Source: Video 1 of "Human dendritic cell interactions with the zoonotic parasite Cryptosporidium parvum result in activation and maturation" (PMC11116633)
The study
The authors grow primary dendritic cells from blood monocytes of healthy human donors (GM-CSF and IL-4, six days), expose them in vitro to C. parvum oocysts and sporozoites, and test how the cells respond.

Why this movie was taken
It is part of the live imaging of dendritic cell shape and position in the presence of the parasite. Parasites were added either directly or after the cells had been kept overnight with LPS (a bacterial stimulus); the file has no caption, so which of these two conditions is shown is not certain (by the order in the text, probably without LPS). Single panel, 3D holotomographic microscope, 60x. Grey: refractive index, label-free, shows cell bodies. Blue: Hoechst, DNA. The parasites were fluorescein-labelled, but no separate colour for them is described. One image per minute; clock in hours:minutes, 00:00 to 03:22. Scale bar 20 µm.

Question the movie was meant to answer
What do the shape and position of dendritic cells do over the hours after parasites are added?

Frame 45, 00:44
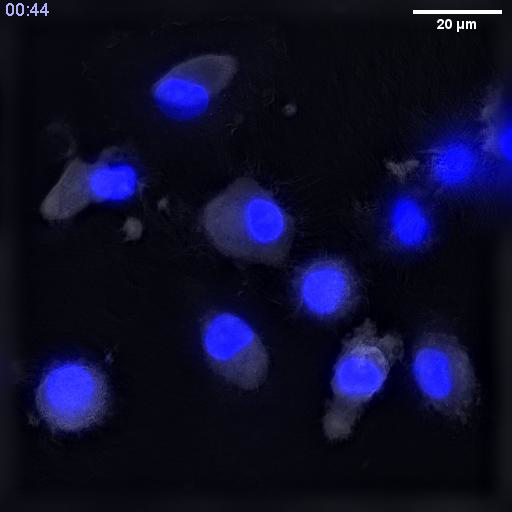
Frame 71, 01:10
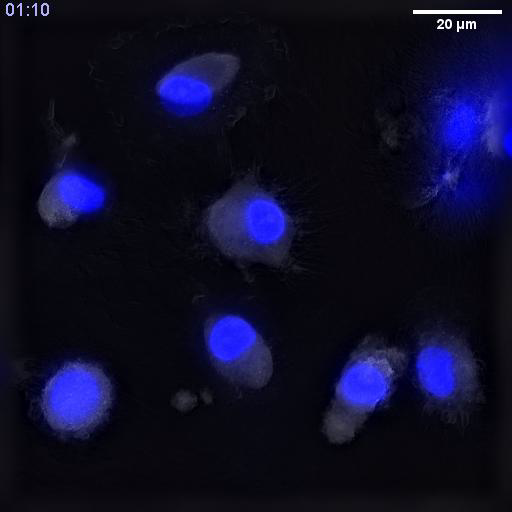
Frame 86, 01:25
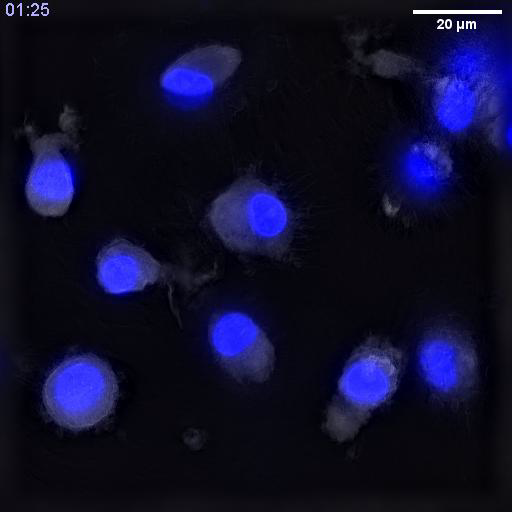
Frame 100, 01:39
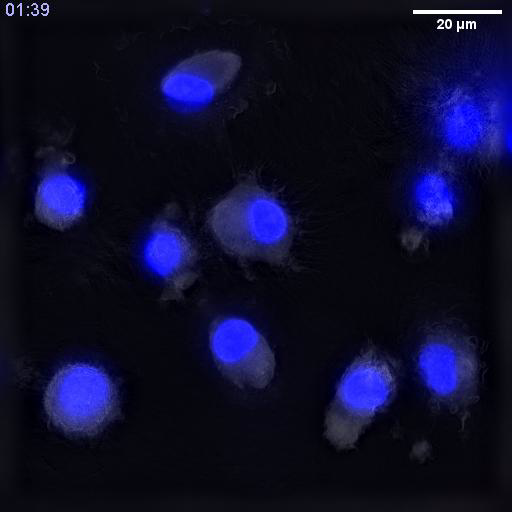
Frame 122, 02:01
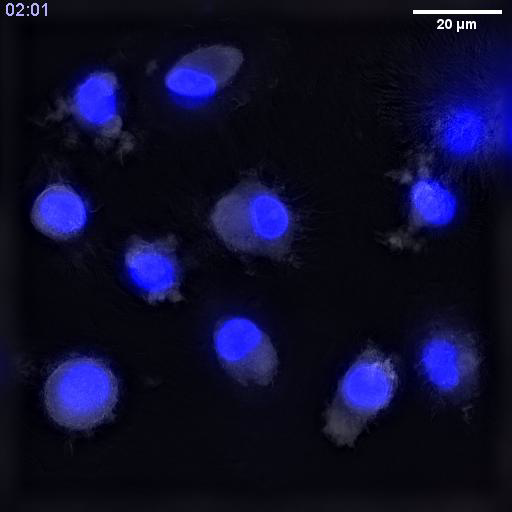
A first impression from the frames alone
Residents lose footprint while settled newcomers gain it. Seen: the central, top and elongated residents compact. Over the same period the lower-left and left-hand cells become larger, smooth-edged discs with a visible cytoplasmic rim; the lower-left cell goes from about 15 to 17 µm across by eye. Inference: opposite trends in one field are hard to explain by a single global cause such as osmotic drift, focus change or light damage acting alike on all cells. Cells may be converging on a common rounded, moderately spread state, with residents relaxing from over-spreading and newcomers flattening slowly.

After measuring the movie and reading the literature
Opposite cell size trends probably reflect focus drift
In one movie, four flat resident cells seem to shrink while two of four rounder newcomers seem to grow, but the same opposite changes appear and reverse within minutes as the picture goes through focus, so much of the trend is probably the displayed plane moving through cells of different shape.

The decisive test, 3D height and volume over time, could not be run: the file is a 2D export. Parasite-free and low-light controls are absent too. The plane shift below is inferred.

The reader saw residents lose footprint while newcomers gain it, and argued that one global cause could not do both. In this one movie, 4 of 5 residents lose displayed area between frames 40-60 and 190-203, and 2 of 4 newcomers gain. The lower-left cell does go from 15.1 to 17.1 µm, but it was already as large at frame 21. The trend is not steady: counted from frames 29-38 the central cell loses only 5%, and after the stage jump at frames 122-123 little change remains except in the right-hand cell.

The argument against a global cause fails. A rising plane cuts a spread dome smaller and a near-sphere larger. After frame 139, the 4 losing residents fluctuate together and 4 of 4 newcomers oppose them, beyond circular-shift limits. Before the jump, lower-left opposes them but left-hand A does not significantly. In one event, frames 147-152, all 4 residents are smaller and all 4 newcomers larger than ten minutes later. The central cell's nuclear envelope fades and returns as a sharp ring in the same frames, as do neighbouring fibres.

The dip resembles the slow change across six cells (cosine 0.976, 2 of 720 permutations). Scaling by fibre texture predicts the slow loss in 3 of 4 residents and half of the lower-left gain. This links the slow trend to focus, but only through one proxy beside one cell.

Several measurements oppose this reading. Background texture far from cells does not follow the wobble. Hoechst edge sharpness follows it in 4 of 6 cells after the jump, with conflicting signs before it. Nuclear texture flips sign across the jump. Predictions before the jump fail for bilobed and left-hand A, and the right-hand cell shrinks more than predicted. I therefore put focus as the main cause of the slow trend at 0.72, and of the minute-scale antiphase at 0.9. Real retraction of the right-hand cell and real shape change of the lower-left cell may contribute.

Video 2 cannot test this. Figure 1D of the paper shows a still and tracks, not footprint; passages read and a keyword search give no axial correction. Axial drift is a known problem (Fast4DReg). What remains is a caution: opposite size trends do not rule out a focus change when cells differ in shape.

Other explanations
1. Real convergence, residents relaxing and newcomers flattening: 0.08 as main cause. For: net signs in 4 of 5 residents and 2 of 4 newcomers; unexplained residuals. Against: 2 of 4 newcomers do not grow; little trend after the jump; reversible antiphase; lower-left mean grey rises 54 to 61 while enlarging, whereas spreading endothelial cells lose refractive index (display gain here may vary, so weak).
2. Mixed, with focus as a minor part and real shape change as the larger part of the slow trend: 0.17. For: right-hand residual, visible rounding of lower-left in frames 24-41, failed pre-jump predictions, remote texture not following. Against: matching dip and slow patterns.
3. Display or threshold scaling: 0.02. Both thresholds agree; the central, top and elongated residents brighten while shrinking.
4. Osmotic, thermal or light response of cells: 0.01 as main cause. It does not readily explain a nuclear envelope fading and returning in minutes; no control was available.
The stage jump adds a step, not the trend (top 143 to 128 µm² over frames 122-125).

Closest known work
Nearest for the explanation: PMC10022679 (Fast4DReg, passages opened). Same: imaging drift, from thermal expansion or sample movement, including axial drift and its correction. Differs: no opposite apparent size trends by cell shape in the passages read. Left as new: only this worked example, not a new phenomenon.
Nearest for the biology: PMC12919655 (passages opened). Same: Nanolive imaging of a field where some cells are attached and others adhere and spread. Differs: endothelial cells, spreading with falling refractive index.
PMC4179490: opened by keyword with no match, so abstract only; podosome loss in dendritic cells after TLR signalling, not measured here. PMC7962447: abstract only, dendritic cell shape on fibronectin. Searches for focal-plane bias on cell section found no direct match.

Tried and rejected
Global-threshold tracking stopped with a script error and was replaced by windowed tracking. Phase correlation after the jump carried my own 34-px crop offset and is not used. My first draft gave newcomer rises of 6-34% in the dip; the 34% came from leftB frames before it was in place, so only frames 158-170 are now the baseline. Fibre texture was preferred after nuclear texture flipped sign across the jump, a post-hoc choice. Remote texture and Hoechst sharpness, run as independent checks, were negative and mixed respectively. Left-hand A before the jump is too irregular for regression. Video 2 was uninformative.

